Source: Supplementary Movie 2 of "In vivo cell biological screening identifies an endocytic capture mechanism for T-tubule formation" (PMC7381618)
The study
The authors use live imaging, electron microscopy, mutants and protein overexpression in zebrafish embryos to study how T-tubules form. T-tubules are surface-connected membrane tubules that carry action potentials into the depths of a muscle fibre.

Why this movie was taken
It is part of the basic description of T-tubule development in living embryos, before any perturbation. It is a confocal timelapse of trunk muscle in a transgenic embryo, anaesthetised and mounted in agarose. The marker is EGFP-CaaX, a general membrane marker that labels both the sarcolemma (the fibre's surface membrane) and the T-tubules. It is shown in greyscale, in a single panel; brighter means more marker. The printed clock gives hours:minutes post fertilisation (hpf), from 30:00 to 39:20. The interval is not stated; the clock and frame count suggest about 5 min per distinct frame. No scale bar is visible in the first and last frames. Any blue arrows were added by the authors.

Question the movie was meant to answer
How do the labelled membranes inside the muscle fibres look between 30 and 39 hpf, and what, if anything, changes in their arrangement over time?

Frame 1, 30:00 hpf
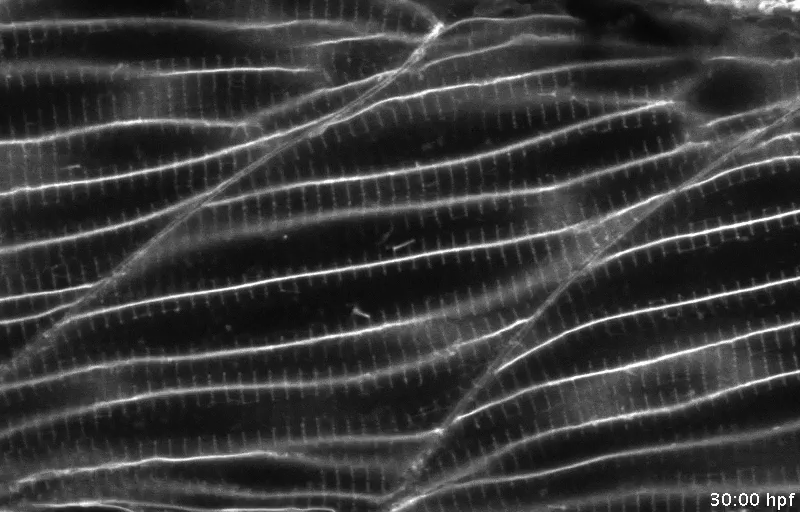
These are trunk muscle fibres, each a long cell anchored at its ends to the oblique myosepta that separate neighbouring muscle blocks. EGFP-CaaX, held in membranes by its lipid tail, marks the sarcolemma and any membrane continuous with it. In working muscle, an action potential runs along the sarcolemma and down the T-tubules, where voltage sensors trigger calcium release from the adjoining sarcoplasmic reticulum, so that myofibrils deep in the fibre contract together with those at the edge. The movie asks how this internal network is built in unperturbed fibres.

At 30 hpf the fibres have already begun the system but not completed it. Thin, slightly beaded tubules project inward from the sarcolemma at regular intervals, almost perpendicular to the fibre axis. That periodicity suggests they are positioned by the sarcomeres, probably at the Z-lines as known in fish muscle. Most stop a short way in, leaving the fibre core largely unlabelled. Some appear to span a fibre, but mainly in hazy patches where the optical section probably grazes its surface. A few neighbouring tubules are joined by lengthwise links into small box-like loops, so the network is not purely transverse. Isolated short rods in the core may be internal membrane compartments or tubules whose connections lie out of plane.

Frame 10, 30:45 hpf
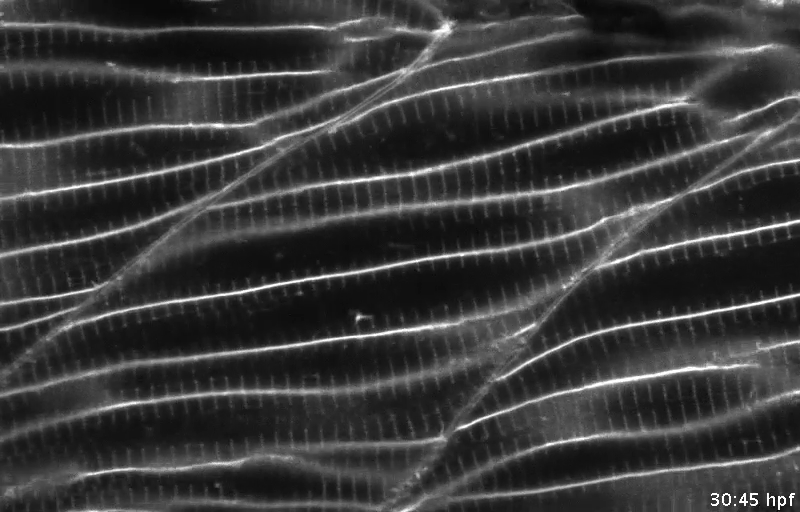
The T-tubules show no clear net growth over these 45 minutes. In the wide fibres they still stop a short way in from the sarcolemma, leaving a broad unlabelled core, and their regular spacing is unchanged. If they are elongating, it is too slow to separate from the focus shifts, which repeatedly bring fibre surfaces in and out of the section.

One such shift refines the earlier note. In a fibre of the posterior or anterior neighbouring block, a hazy surface patch gives way to a darker, deeper-looking profile, and faint tubules still cross most of it. Near-complete crossing is therefore not only a grazing effect. Tubules of similar reach probably bridge a thin part of a fibre but not a thick one.

The two isolated core structures behave differently. One rod fades to a trace, through movement, remodelling or loss of focus, while the other stays put and bright, so it is a lasting membrane compartment rather than a passing vesicle. Its connection to the surface remains unresolved.

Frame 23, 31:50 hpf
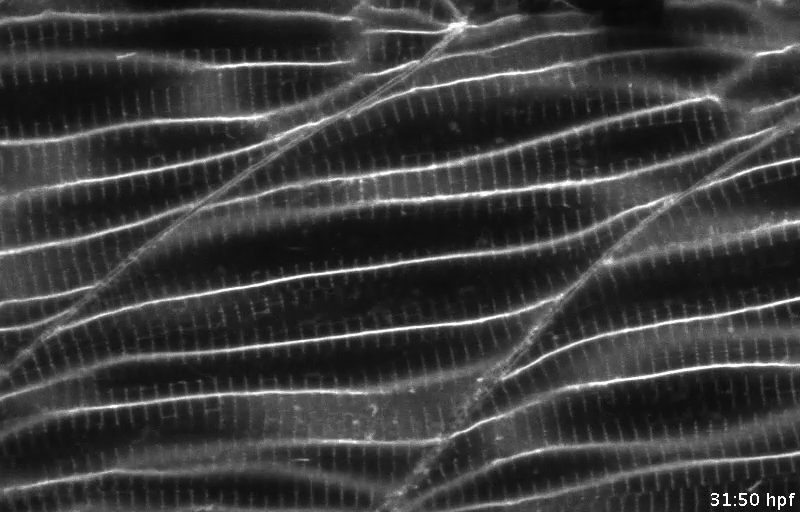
The T-tubules remain an incomplete, edge-anchored system, with no clear net inward growth in about an hour. They keep their regular spacing, and the wide fibres still have an unlabelled core. More lengthwise links and box-like loops can be made out near some sarcolemmas, but new links cannot be separated from links newly brought into the section.

The bright core compartment keeps recurring until 31:40, alternating between a two-armed and a thinner, crossed form as focus shifts, then is absent at 31:50. It is probably a branched three-dimensional membrane body that has left the section, although breakdown or movement remains possible. The fainter rod also reappears in between, so its earlier fading was probably loss of focus too.

Where the section grazes one fibre's surface, EGFP-CaaX marks small puncta and a short curled element among the tubules. These could be endocytic vesicles or sarcolemmal invaginations, and both are plausible membrane sources, but none is seen joining a tubule.

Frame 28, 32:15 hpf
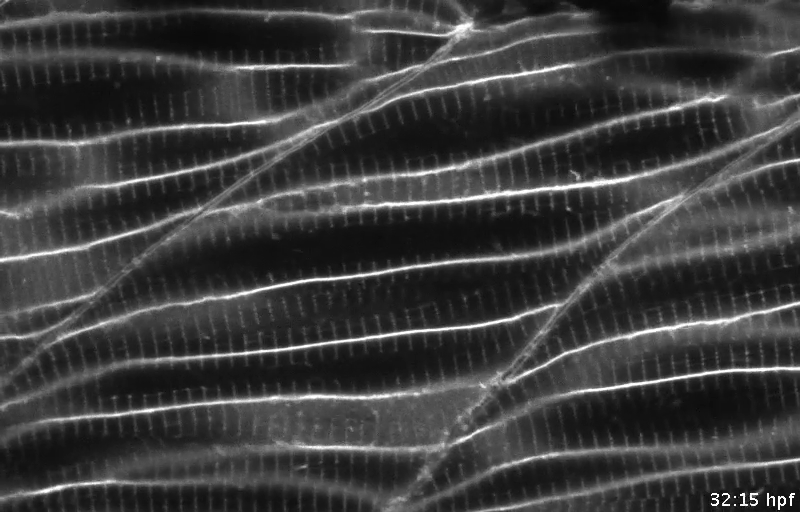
The T-tubules again show no resolvable net growth over these 25 minutes. Where the section cuts deeply through the wide fibres, tubules still reach only a short way in from the sarcolemma and keep their regular spacing. Box-like lengthwise links stand out beside one sarcolemma in the posterior or anterior neighbouring block, but the section has shifted there too, so new assembly cannot be claimed.

The surface membrane is the more changeable part. Small EGFP-CaaX-rich bumps and curls on or beside the sarcolemma differ from one 5-minute frame to the next, including a bright curl above one fibre edge by 32:15. They could be membrane folds or endocytic carriers moving on this timescale, though focus may account for some, and none is seen feeding a tubule. In the grazed fibre, several puncta have gone while tubules remain, which weakly suggests that the two are separate pools.

A wavy oval outline at one fibre's edge appears at 31:55, disappears, then returns at 32:10, so it is probably a sarcolemmal contour entering the section rather than a newly formed compartment.

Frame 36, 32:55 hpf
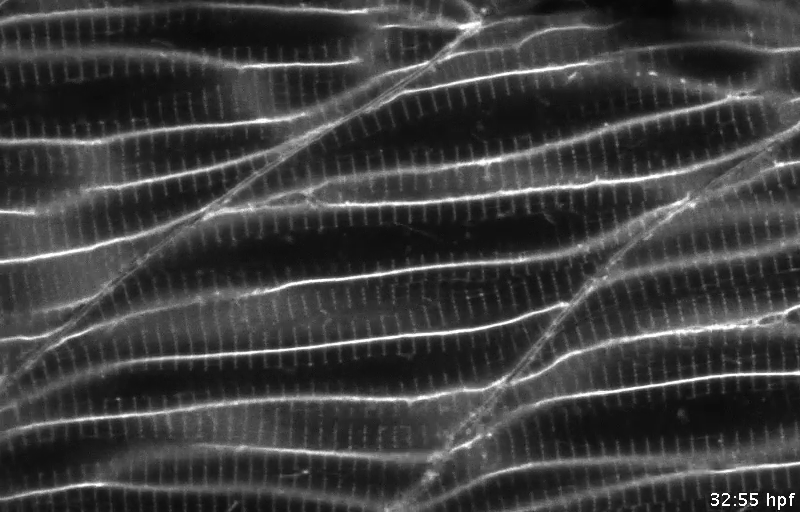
The T-tubules again give no clear evidence of net growth. In the thickest fibres they keep their regular spacing and still leave a broad unlabelled core. Where haze clears in one fibre of the neighbouring block, beaded tubules become easier to follow across its width, but the section has moved there, so this probably shows existing tubules rather than new extension.

The clearest change is at the fibre boundaries. Between two fibres of that block, a single smooth EGFP-CaaX line becomes rough, then by 32:50–32:55 splits into bright, branching strands around small gaps. Abutting sarcolemmas may be folding or separating locally, or the process of another labelled cell may lie between them; a shift in depth could also expose such structures. Bright puncta along the myoseptum from about 32:30 change between frames, consistent with active membrane at fibre ends or in neighbouring cells.

The earlier oval contour gives way to a forked membrane junction, supporting a fibre-boundary origin. No surface structure is seen feeding a tubule.

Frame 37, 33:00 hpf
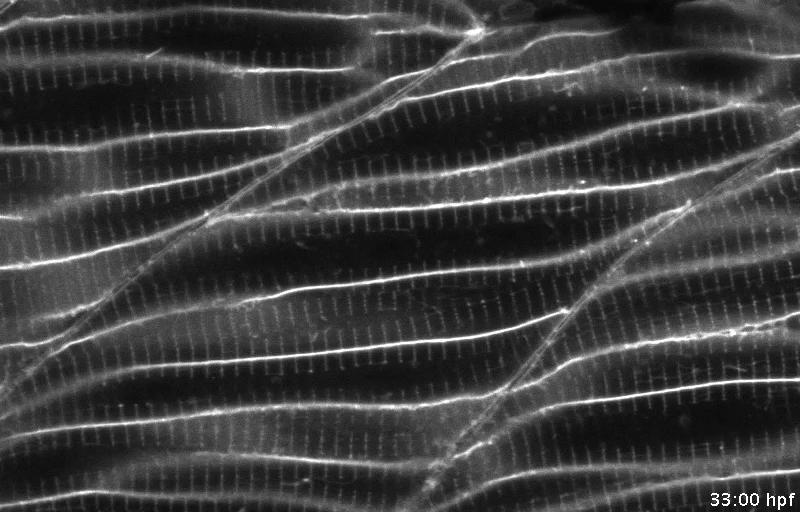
The T-tubules show no resolvable inward growth in these five minutes. They keep their regular spacing and still stop short of the core in the widest fibres. Lengthwise links are clearer, though. In one wide fibre, a bright link now joins neighbouring tubules near their inner tips, where little was visible before, while a faint curved core element beside it stays in place. That could be a new connection, but the tissue and section have also shifted, so it must persist to count.

The rough boundary in the neighbouring block remains beaded and split around small gaps, with its strands rearranged. Its persistence makes it more than single-frame flicker, probably local membrane remodelling or an intervening cell process.

Elsewhere, a small sarcolemmal spike is gone and a bright punctum lies just inside the fibre nearby. This could be membrane pinching inward, but five minutes between views is too coarse to link the two, and the punctum is not seen joining a tubule.

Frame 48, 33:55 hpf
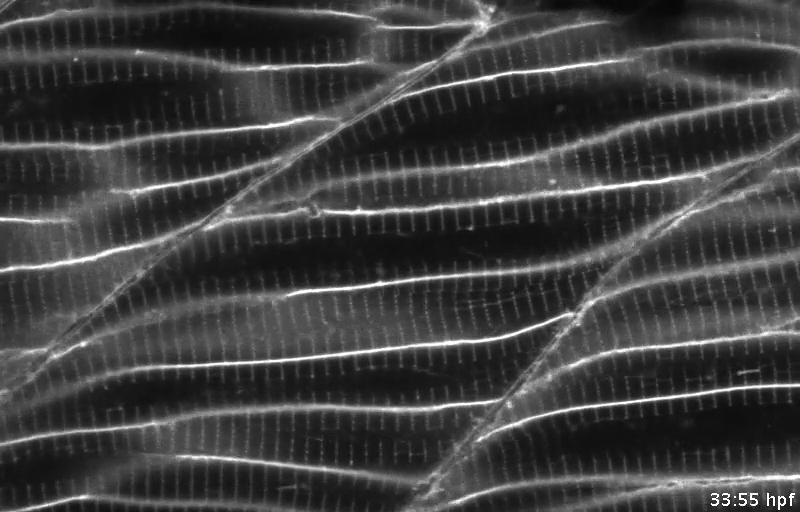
The T-tubules are now lengthening slowly, behind a front partly bridged by lengthwise membrane. In the wide central fibre, a row of 14 tubules deepens from about 1.5 to 1.7 tubule spacings over these 55 minutes while the spacing stays fixed, so existing tubules extend and no new rows are inserted. The step is small, and focus contributes to individual frames.

The inner-tip link first seen at 33:00 holds. From frame to frame a thin strand keeps joining the ends of neighbouring tubules, and at 33:55 one tip nearby carries a bright EGFP-CaaX spot. These links are therefore part of the network and outlast a passing vesicle. In the neighbouring block, a short rod along the fibre axis persists from about 33:15, with one end meeting a transverse tubule, so it too may be a link. Near one fibre end, lengthwise strands repeatedly cross several tubules.

The surface remodels faster. The rough boundary is mostly a single line again, with a fork remaining, while the forked junction near the myoseptum narrows to a small, changing loop, as if a gap between fibres were closing or leaving the section. In a grazed fibre, bright puncta and curls reshape between views, then fade among steady tubules, further supporting separate pools.

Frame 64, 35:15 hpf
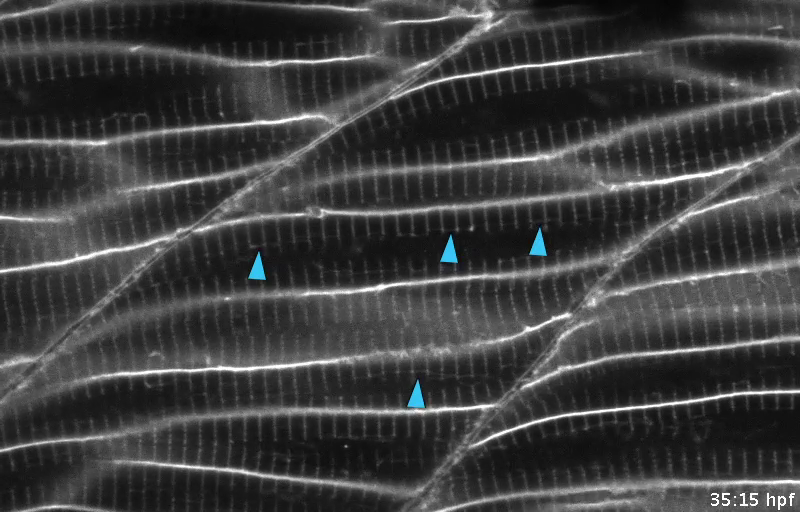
Lengthwise membrane now bridges the inner ends of the T-tubules, and the authors' arrows mark such elements. In the widest central fibre, tubules hanging from one sarcolemma are joined tip to tip by thin strands running along the fibre axis, under a row that has deepened only slightly, to about 1.8 tubule spacings. Some links beside the bright-tipped tubule last for most of this interval, while the link farther along the row, present since 33:00, is lost by about 34:10 although its tubules remain. In a nearby fibre, the fourth arrow points to lengthwise membrane arching past several tubules. Such bridges look like temporary struts at the advancing front, made and removed over about an hour, while transverse spacing stays fixed.

The lengthwise rod in the neighbouring block shows similar turnover. It is lost after 34:10; a shorter piece links two adjacent tubules at 34:25, is only a punctum at 34:30–34:35, then fades to faint membrane. Removal or breakdown is likely, though small depth changes could contribute; it is not seen turning transverse.

A previously smooth boundary between two fibres becomes beaded by 34:35, partly smooths, then is rough again at 35:15, beside changing puncta in the grazed fibre. The surface membrane is probably folding or trafficking locally, although shifting focus could contribute.

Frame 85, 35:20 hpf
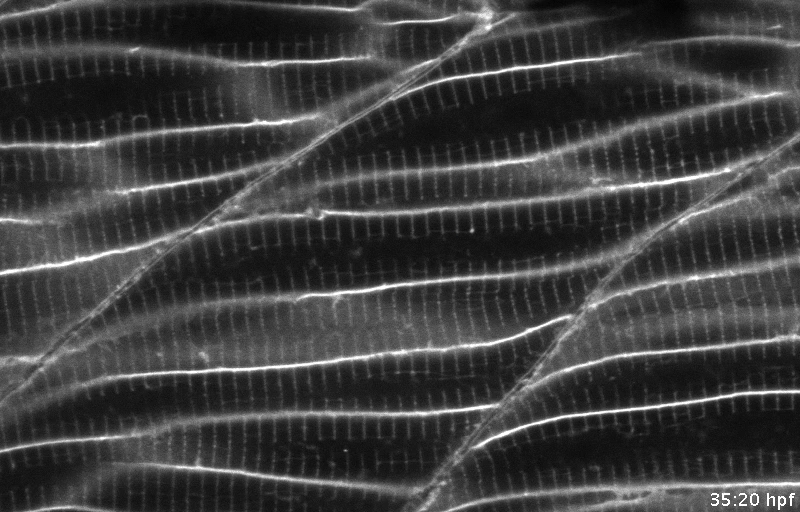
The T-tubules keep their inner-tip bridges but show no resolvable inward growth in these five minutes. In the widest central fibre they hold their spacing around an unlabelled core, and several of the lengthwise strands arrowed at 35:15 can still be followed between neighbouring tips. One tubule keeps the bright EGFP-CaaX spot at its inner tip that it has carried since 33:55, so this is more than a passing vesicle. It could be a local swelling, or a bend where membrane turns from transverse to lengthwise. The bridging strand in the nearby fibre is also still traceable.

The surface membrane changes more. The rough fibre boundary is again a nearly smooth line, and a small curl now hangs from the sarcolemma at the opposite edge of the grazed fibre. Rapid folding and flattening is possible, but the boundary also sharpens, so a small change in depth is at least as likely.

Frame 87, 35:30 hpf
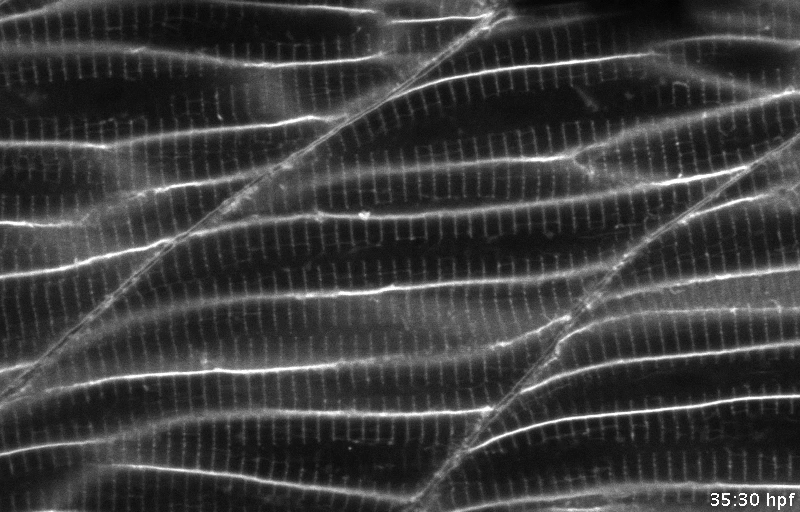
The T-tubules' lengthwise bridges are changing faster than the tubules grow. In the widest central fibre the bright inner-tip spot is still there at 35:25 but gone at 35:30, along with the links beside it, while others farther along the same row remain. The tubules themselves stay and look slightly deeper. This fits a temporary bridge being taken apart, although the section also shifts between those two views. Spacing is unchanged and the core is still unlabelled.

In the neighbouring block, a hazy band sharpens into a distinct sarcolemma reaching the myoseptum, with tubules on both sides. This is almost certainly an existing boundary between two fibres, sloping through the section, rather than a new membrane. The fork now clear at another boundary probably has the same origin.

Finer remodelling is plausible at the surface. A bright EGFP-CaaX bump appears on one sarcolemma at 35:25 and is larger at 35:30, while the intermittently rough boundary beads again, then partly fades. A faint elongated body also appears in an upper fibre's core, unconnected to any tubule here.

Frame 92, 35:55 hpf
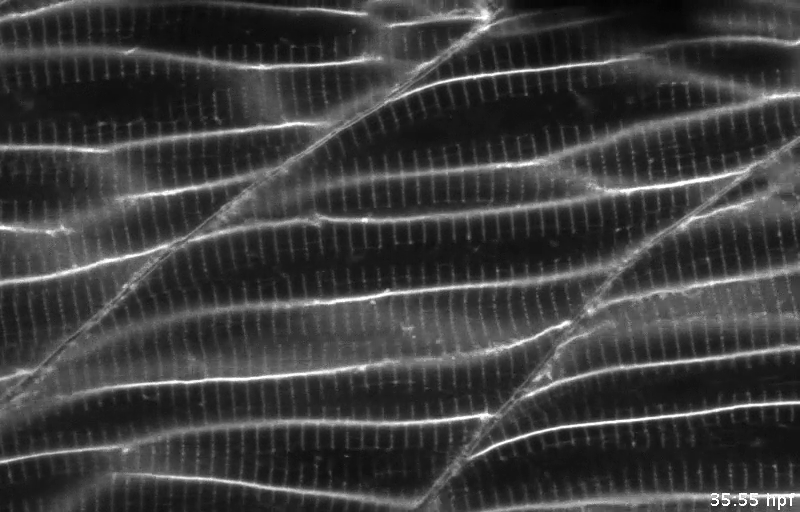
The T-tubules keep advancing too slowly to resolve clearly in 25 minutes, with lengthwise bridges at their inner ends. They keep their regular spacing and the widest central fibre still has an unlabelled core. In that fibre a box-like link joining neighbouring tips recurs through these views, and similar links recur near the inner tips in the fibre just above, consistent with a mixed transverse and lengthwise network.

The elongated core body seen at 35:30 holds its position through 35:50, brightening and dimming, then almost vanishes at 35:55. It is probably a lasting membrane compartment that has left the section, and it never visibly joins a tubule.

Surface membrane changes faster. The sarcolemmal bump is largely gone by 35:40, with only a small bright spot there at 35:55. A knot farther along that membrane remains throughout. Puncta in the grazed fibre also come and go among steady tubules, consistent with a separate trafficking or folding pool. The sloping fibre boundary in the neighbouring block blurs again, supporting a depth effect rather than new membrane.

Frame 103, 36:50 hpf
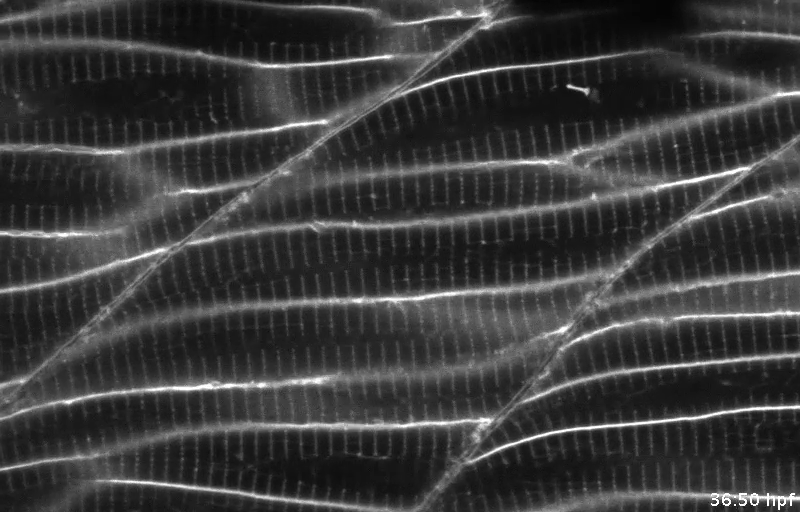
The T-tubules have lengthened slightly over these 55 minutes. In the widest central fibre, the row of 14 tubules deepens from about 1.9 to 2.1 tubule spacings while spacing stays fixed, and tubules from the opposite edge also reach further, leaving a narrower core strip. Some tubules now pass beyond lengthwise links near which they had ended, as if the front had advanced past its bridges. The section has also moved: the grazed fibre loses its haze and now shows tubules hanging from both edges of a darker interior, probably a deeper cut rather than retraction, so depth may account for part of the change.

The upper fibre's core body supports the earlier idea of a lasting compartment. It returns as a bright rod by 36:05, is lost at 36:15, is faint at 36:20, then stays bright from 36:30 to 36:50 in almost the same place. Its changing outline suggests a tilting or remodelling membrane body, still joined to no visible tubule.

At the surface, a forked fibre boundary forms a curl at 36:30 that later opens out, while the central fibre's knot persists. Another boundary resolves into two lines at 36:50, probably the apposed sarcolemmas of neighbouring fibres.

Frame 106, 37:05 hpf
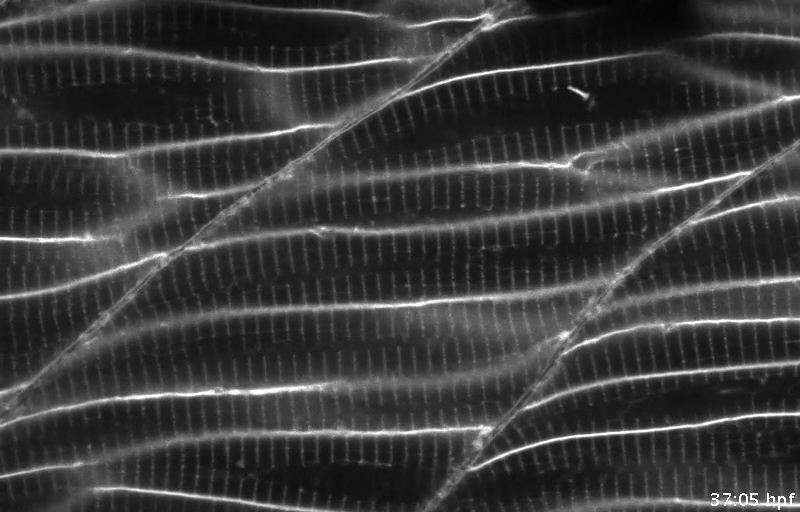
The T-tubules show no further resolvable growth over these 15 minutes. They keep their regular spacing, and the central fibre's core remains the narrow strip it had become by 36:50, while other fibres keep broader unlabelled cores.

The upper fibre's core body stays bright in every view with only small changes in outline, strengthening the case for a lasting internal compartment, still joined to no visible tubule. In a fibre of the block beyond the next myoseptum, fainter core membrane also lasts: short rods stay in roughly the same place while changing outline, and a fine curved thread is traceable in each view, still faint at 37:05. Their durability argues against passing vesicles, though whether they reach the surface is unresolved.

The surface again changes faster. The forked boundary closes to a blunt tip at 36:55–37:00, then reopens as a hooked curl at 37:05, while the paired lines seen elsewhere at 36:50 merge into one. Apposed sarcolemmas may be separating and re-apposing, but small depth changes could do the same. A bright punctum on the myoseptum lasts only one view, consistent with passing membrane traffic.

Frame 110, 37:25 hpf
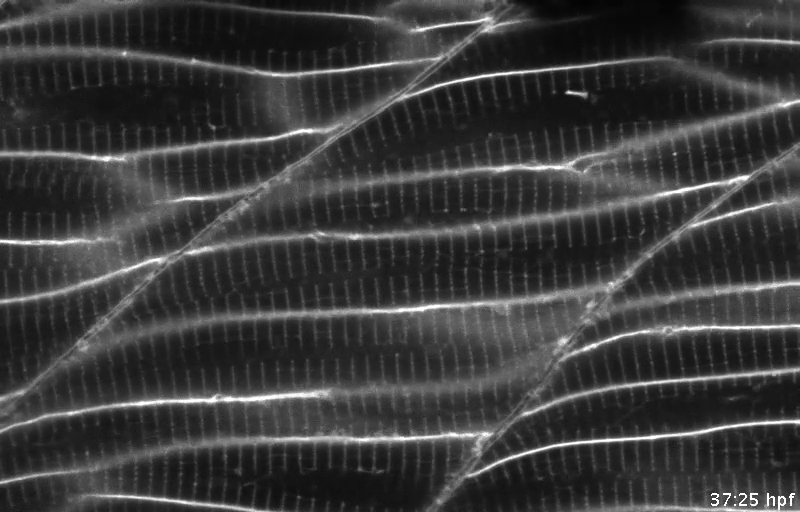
The T-tubules again show no inward growth separable from depth over these 20 minutes, but some of the less orderly internal membrane proves durable. Near one end of the central fibre, a small curled element with a short lengthwise piece beside it stays among the inner tubule ends in every view. It is therefore a lasting part of the membrane system, perhaps an immature tubule or link.

The upper fibre's bright core body swings from an oblique, two-part outline to a rod more nearly along the fibre axis by 37:20–37:25. It is probably reorienting or reshaping, though a tilted body crossing the section could look similar. In the block beyond, the curved thread remains faintly traceable to 37:25, while the nearby rods change shape in roughly the same place.

Along the myoseptum, EGFP-CaaX-rich clumps become more prominent from 37:15, suggesting membrane folding or trafficking at fibre ends or in adjacent cells, with depth also contributing. The forked boundary narrows at 37:10, then partly reopens.

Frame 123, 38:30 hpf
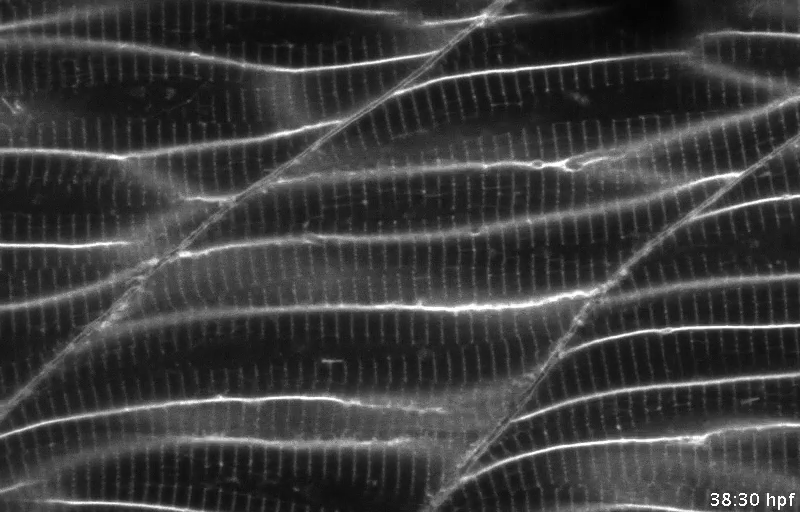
The T-tubules have almost bridged the central fibre that carried the arrows. Its tubules keep their regular spacing, and already at 38:20 those from opposite edges are separated by only a narrow gap, about a third of a tubule spacing. At 38:30 they nearly meet, but haze arrives with that view and several structures change together, so this last step is probably a shift in depth. The formerly grazed fibre beside it, now the widest here, still has an unlabelled core.

A lengthwise rod appears in that widest fibre at 38:20 and is brighter at 38:30. It lies across the inner tips of neighbouring tubules, where a link would be expected, though its connection to each is not resolved.

Core membrane elsewhere remains separate from the ordered rows. The upper fibre's bright body stays until 38:20, then fades to a smudge at 38:30, probably leaving the section. At the forked boundary, apposed membranes close from 37:45 to 38:10, reopen by 38:20, then form small loops at 38:30. The boundary between the two central fibres also roughens then. Local folding or separation is plausible, with depth contributing. A surface punctum and curl at 38:10 are gone by 38:20, consistent with faster membrane traffic.

